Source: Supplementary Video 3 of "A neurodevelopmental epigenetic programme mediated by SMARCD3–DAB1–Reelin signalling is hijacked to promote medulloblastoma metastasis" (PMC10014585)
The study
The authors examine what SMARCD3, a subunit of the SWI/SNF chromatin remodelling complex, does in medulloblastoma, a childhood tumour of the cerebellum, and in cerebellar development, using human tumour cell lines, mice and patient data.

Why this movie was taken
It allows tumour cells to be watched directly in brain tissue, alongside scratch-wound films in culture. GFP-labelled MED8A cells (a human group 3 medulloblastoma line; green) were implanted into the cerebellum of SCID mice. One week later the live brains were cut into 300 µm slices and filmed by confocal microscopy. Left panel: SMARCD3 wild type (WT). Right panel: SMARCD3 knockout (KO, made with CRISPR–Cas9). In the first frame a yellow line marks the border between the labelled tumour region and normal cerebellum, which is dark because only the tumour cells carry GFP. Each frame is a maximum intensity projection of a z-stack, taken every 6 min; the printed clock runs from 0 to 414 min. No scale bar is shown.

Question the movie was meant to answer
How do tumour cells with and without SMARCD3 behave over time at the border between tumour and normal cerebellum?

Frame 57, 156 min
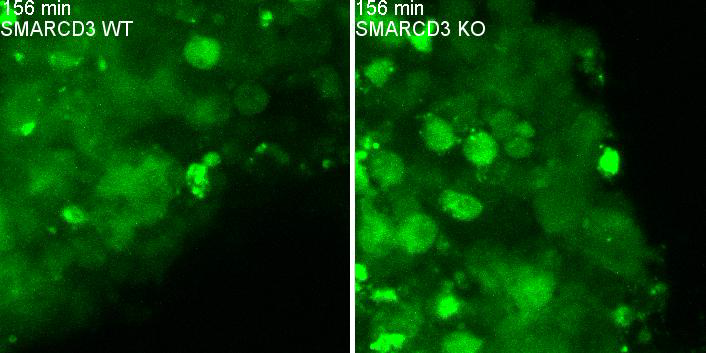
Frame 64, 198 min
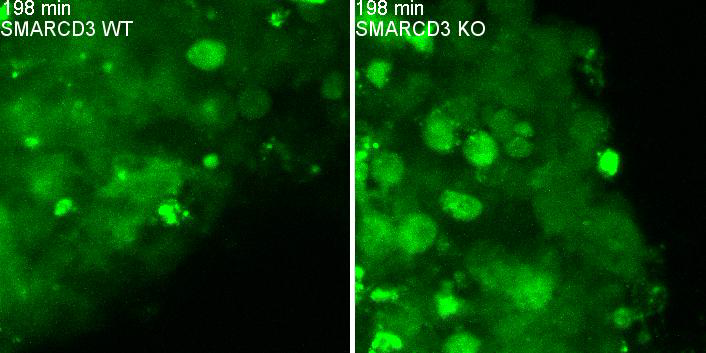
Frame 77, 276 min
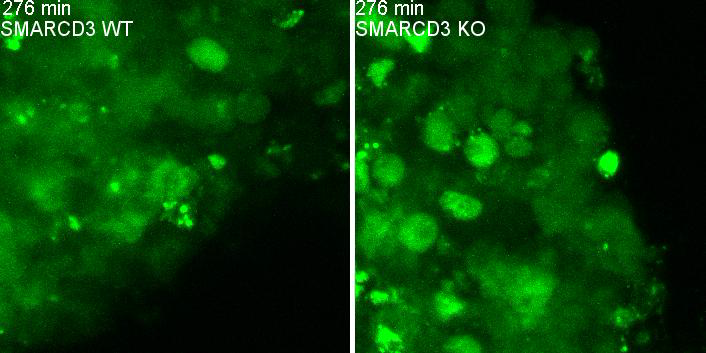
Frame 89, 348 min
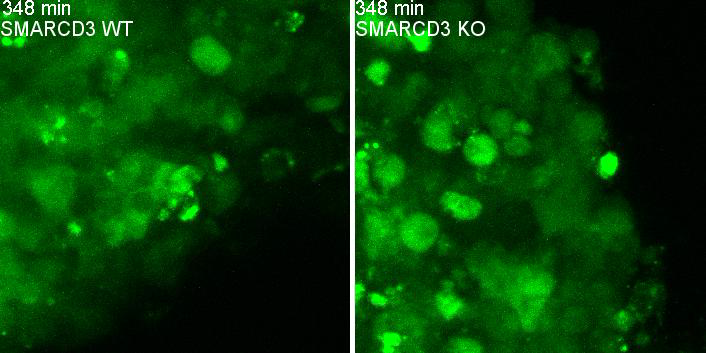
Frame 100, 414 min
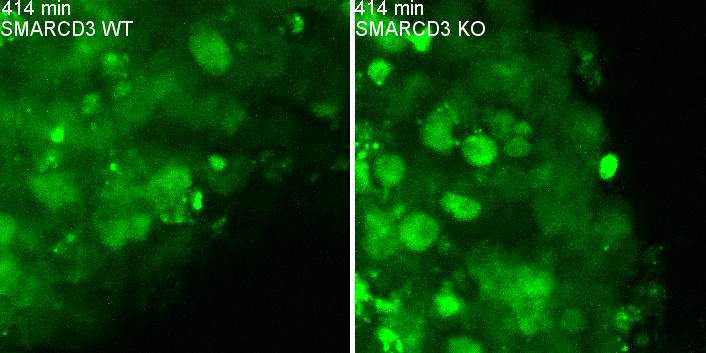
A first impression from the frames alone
The fast-moving GFP-positive bodies are almost all in the WT slice; if they are host phagocytes, host cell behaviour also differs between the slices. Frames: WT bodies travel, reverse, scatter and regroup at several sites (marginal cluster, deep left body, compact body). In KO, bright bodies inside the graft keep their places for 414 min and only marginal specks rearrange. Inference: the notes favour microglia or macrophages carrying tumour GFP in WT. If so, their near absence in KO is not explained by tumour cell motility alone. Either SMARCD3-expressing tumour cells recruit or activate phagocytes or supply more debris, or the KO slice is less healthy or imaged at another depth. If the bodies are tumour cells, the contrast instead supports a motility defect. The two readings give the genotype comparison different meanings.

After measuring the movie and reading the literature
Bright bodies travel in one tumour slice only
In one brain slice carrying SMARCD3-normal tumour cells, small bright bodies travel through the graft, while equally numerous ones in one knockout slice stay put; one closely viewed cluster looks like a scavenger cell loaded with tumour fragments, but nothing in the film proves that or ties the difference to the gene.

The tests that would decide what these bodies are, a host-cell label, a tumour nuclear label and a viability dye in replicate slices, do not exist for this film. What follows is one slice per genotype.

The mobility contrast is real. After local tissue movement is subtracted, about 23 of 92 thirty-minute steps of bright WT objects exceed 10 px, against about 5 of 272 in KO. Sorting by size, without drift correction, gives the same direction: small bodies move a median of 7.0 px in WT and 1.4 px in KO.

Several measurements limit this. The WT tissue slides about 28 px right and down over the film, so the striking count of 13 of 20 WT tracks against 0 of 16 KO tracks leaving their start by 25 px is partly drift; 20 of the 25 WT movers end further right, and 20 further down. Phase correlation did not show the same steady slide, so the correction is approximate. Large and dim objects also move more in WT, and KO structure stays 0.80 correlated after four hours against 0.09. The whole WT slice is livelier, not just its bright bodies.

The first reader's near absence in KO is wrong. Small bodies are about as numerous there (8.4 per frame against 9.4), and two lower-left granular clusters remodel without travelling. A marginal window changed little late on.

Identity rests on one WT cluster. Its bright inclusions gather, string out with dim specks behind, and regroup. Labelled microglia are known to migrate and engulf dying cells in slices, and xenograft hosts on a scid background keep phagocytes. I give a phagocyte 55% for that one cluster, with a blebbing tumour cell or fragments next. Other movers were not inspected closely enough to be included, and few culture frames were compared.

The step to SMARCD3 is untested. Slice health, depth or adhesion, with or without the published motility defect, is the simpler account. Similar numbers speak against recruitment.

The paper plots the slice contrast as tumour cell movement; phagocyte words returned nothing. Its example tracks lie on or near diffuse cells and skip small bright KO bodies, so contamination of its numbers is not shown. Its culture assays stand apart, and nothing here refutes them.

What remains is a caution: in GFP xenograft slices, eye-catching movement may belong to the host, and tissue drift should be removed before directionality is measured.

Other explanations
1. The cluster is a blebbing tumour cell or tumour fragments (about 35%). For: no host marker; tumour cells also move more in WT. Against: size, gather-and-scatter behaviour. 
2. Debris carried passively (about 10%). For: 20 of 25 WT movers end in the drift direction. Against: about 23 of 92 bright steps still exceed 10 px after flow subtraction.
(Rivals 1 and 2 concern identity; the next two concern the genotype difference.)
3. KO slice sick, deeper or better stuck. For: near-frozen at every scale. Against: some KO granules remodel in place and one tumour cell changes shape. Slice viability untested; BrdU and MTS were on cultured lines.
4. Published SMARCD3 tumour motility defect. For: culture and slice plots. Against as a full account: it would not by itself explain moving host cells, if that is what they are.
5. Drift alone: accounts for much of the large WT top cell's net move (23,19 px) and part of the 25-px excursions, not the >10 px short steps.

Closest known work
Nearest opened: PMC3398896 (passages): labelled microglia migrate to and engulf injured neurons in mouse slices. Same behaviour and preparation type; differs in labelled host cells, no tumour. 
PMC6338872 (opened, passages): microglia phagocytose human glioma xenograft cells in NSG hosts, intravital imaging after anti-CD47. Same host logic; differs in tumour, label and treatment. 
PMC5124743 (opened, passages): zebrafish microglia engulf HT1080 but not U87 or U251 cells; tumour identity changes the response. 
PMC10014585 (source, opened in passages): same film, read as tumour motility. 
PMC11210247, PMC7655158 (search abstracts only): SMARCD3 and immune measures or fibroblasts. 
Left as new: only the possibility that part of the movement in this particular film is host cells, and that its WT and KO slices differ in this; no search hit tested it.

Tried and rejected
Drift as sole cause of the short fast steps: rejected, but the 25-px excursion count is partly drift and is no longer the lead evidence. First tracker biased by texture in large KO cells; size sorting gave the same direction of contrast. Threshold centroid of the WT cluster failed, so no cluster speed is given. Micrometre calibration not attempted (no scale bar). A check gave no output. A drift-corrected version of the size-sorted tracking and tracking in Videos 1-2 were not run; no analysis calls remained.

